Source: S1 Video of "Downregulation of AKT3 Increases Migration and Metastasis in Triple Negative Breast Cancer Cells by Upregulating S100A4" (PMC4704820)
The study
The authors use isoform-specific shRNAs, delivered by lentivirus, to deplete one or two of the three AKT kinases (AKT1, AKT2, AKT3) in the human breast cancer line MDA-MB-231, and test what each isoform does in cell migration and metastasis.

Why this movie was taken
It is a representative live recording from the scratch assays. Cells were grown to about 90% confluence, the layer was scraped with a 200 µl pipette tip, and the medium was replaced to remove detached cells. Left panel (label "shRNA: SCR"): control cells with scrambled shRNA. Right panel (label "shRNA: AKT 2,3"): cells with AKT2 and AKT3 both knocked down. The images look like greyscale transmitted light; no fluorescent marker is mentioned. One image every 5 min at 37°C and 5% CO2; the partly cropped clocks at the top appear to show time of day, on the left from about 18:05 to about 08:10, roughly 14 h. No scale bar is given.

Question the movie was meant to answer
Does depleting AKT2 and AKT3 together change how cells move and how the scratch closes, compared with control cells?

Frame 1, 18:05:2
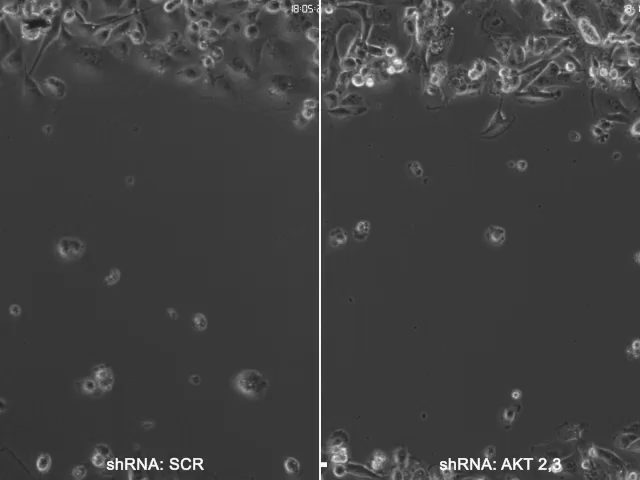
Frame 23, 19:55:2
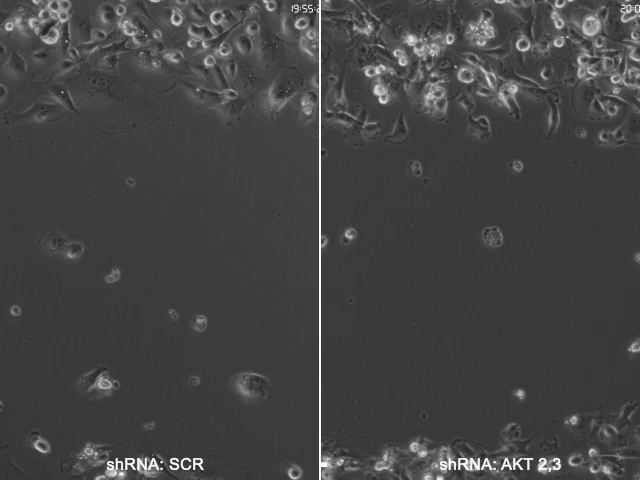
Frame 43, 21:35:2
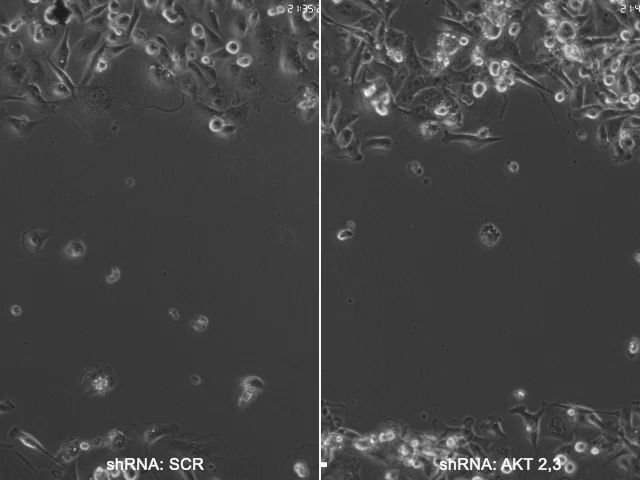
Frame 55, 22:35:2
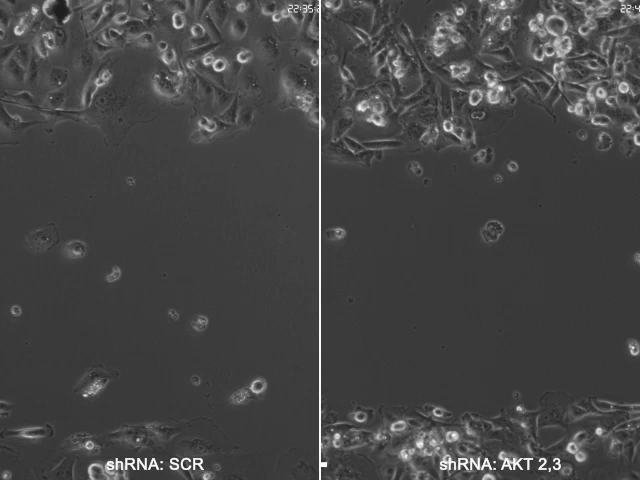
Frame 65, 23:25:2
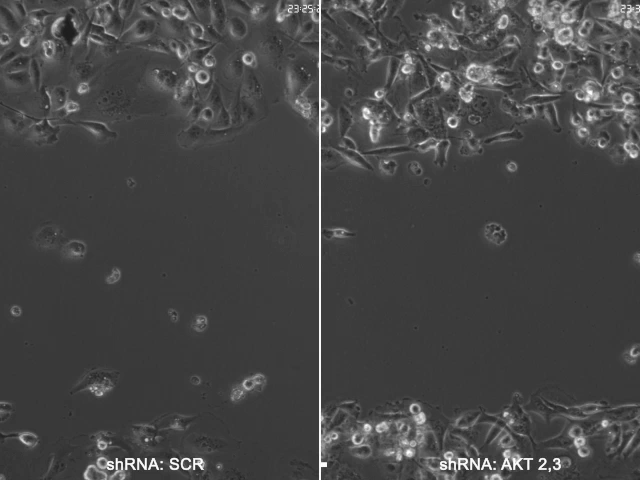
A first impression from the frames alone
The control lower front appears to absorb two cells that were already sitting in the gap at 18:05, so part of its 'closure' may not be migration. Frames: two live bodies lie side by side well inside the control gap at frame 1. Bodies at nearly the same level can be followed as they flatten, fan and contract (frames 20-97), and they seem to be the same cells that become the straight bar (frames 101-136) and the second bar-fronted cell (about frame 126). At frame 170 the lower control front lies at about their level, and they have moved mostly along the wound. Inference: the margin filled in behind leftover cells, so a mean-edge measure would count them as advance. This would make true control migration smaller than the roughly 44% closure in the notes and would weaken the conclusion that both populations covered equal distance. The notes treat the isolated cells and the bar cells as separate stories.

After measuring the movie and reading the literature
Leftover cells join the closing scratch edge
In one control scratch, two small groups of cells left in the gap became part of the advancing edge, making it appear to jump midway, but leaving them out lowers the final measured closure by only about 4 to 5 percentage points.

Two tests the comparison needs could not be run: a replicate control, because all three movies show the same control field, and a matching knockdown correction, because the knockdown's leftover cell cannot be followed after about frame 29. What follows concerns one control field.

When a cell layer is scratched, the wash does not always clear the gap. Here two small bodies sit in the control gap when filming starts, and the first reader suspected that they become the two bar-shaped cells of the later lower front. That is right for 2 of 2. The left is tracked to frame 105 and the right to 88; by eye, tagged by a bright granular cluster, they become the bar and the second bar cell. They are clumps rather than single cells, one member of each perhaps dying (inferred). They barely travel: about 15 and 14 px, partly back towards the margin. The margin comes to them.

At contact the measured front jumps. In the right body's columns it moves 77 px between frames 83 and 85, in the left body's 42 px between 95 and 97, while the stretch between hardly changes. This is joining, not migration.

How much it matters depends on when closure is read. At frame 101 the leftovers account for about a third of lower-front advance and 5-6 points of closure at three thresholds, about 3 at the strictest. By the last frame they account for 14 px, about a fifth of the advance, and closure falls from 46-49% to 42-45%; a wider mask gives 17-18 px. Even that is not specific: cutting out a similar patch anywhere on the front does nearly as much. By then the stretch between the two bodies has reached their level, although the far right lags. The control's lower margin is also partly off the picture at the start, a further uncertainty in any closure figure from this crop.

Leftovers are not peculiar to the control: the margin reaches one in the AKT2,3 panel and one in AKT1,3, none in AKT1,2.

The paper's scratch numbers are single-cell velocities, with closure shown only as images, so its result is not undercut; in this movie knockdown closure (58-62%) already exceeds control, and the correction widens the gap. Equal absolute distance, a claim in the first reader's notes, looks weaker, but only with a one-sided correction.

Cells and debris in the gap are a recognised nuisance. This is a traced example of that problem. Attraction by the leftovers is untested.

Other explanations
1. Bar cells come from the margin and the original bodies died or left. For: automatic tracking ends at contact. Against: 2 of 2 tracked while isolated; the left bar exists before contact. About 3%.
2. Leftovers bias the control enough to change the comparison. For: about a fifth of final lower advance, about a third at frame 101. Against: control closure (46-49%) is already below knockdown (58-62%), so masking widens rather than reverses the difference; the knockdown also meets a leftover. In absolute distance, control gap reduction goes from about 179 to 165 px against about 199 px (threshold 2.0, derived), with no matching knockdown mask. About 10% for closure percentage.
3. Leftovers attract margin cells. For: one V-shaped margin cell attaches under the bar, about frames 128-134. Against: single event, no chance test, and leftover-free columns got as far. About 8%.
4. Drift or splice. Against: debris shift about 1-3 px, no duplicate frames; jumps occur only in the leftover columns, at different times. Under 2%.

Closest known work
Nearest: PMC7991799 (opened): gap segmentation failed in about 5% of images, usually with floating debris and crawling cells; detached pioneer cells after 12 h make automated analysis less precise. Same: cells in the gap disturb the edge measure. Left as new: only a traced, quantified example of attached leftovers joining the front, in one control field.
PMC6209583 (opened): residual debris is washed out, and a debris-littered wound is inadequate for analysis.
PMC6718675 (opened): scratch method aimed at little debris in the gap.
PMC10514857, PMC6305394, PMC7386569, all opened: wash after scratching; no correction for attached leftovers in the passages searched.
PMC10464081, PMC12731330, opened: nothing closer.

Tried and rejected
Drift. S2 and S3 as control replicates (same field). Automatic tracks of small debris: some 'joins margin' calls in a check come from a wide overlap search, so only the two main bodies are relied on. Symmetric knockdown mask: could not be run, the knockdown cell could not be followed beyond about frame 29. The earlier single 36-px step was replaced by the two column-specific jumps. At threshold 3.5 the midway effect at frame 88 is absent.

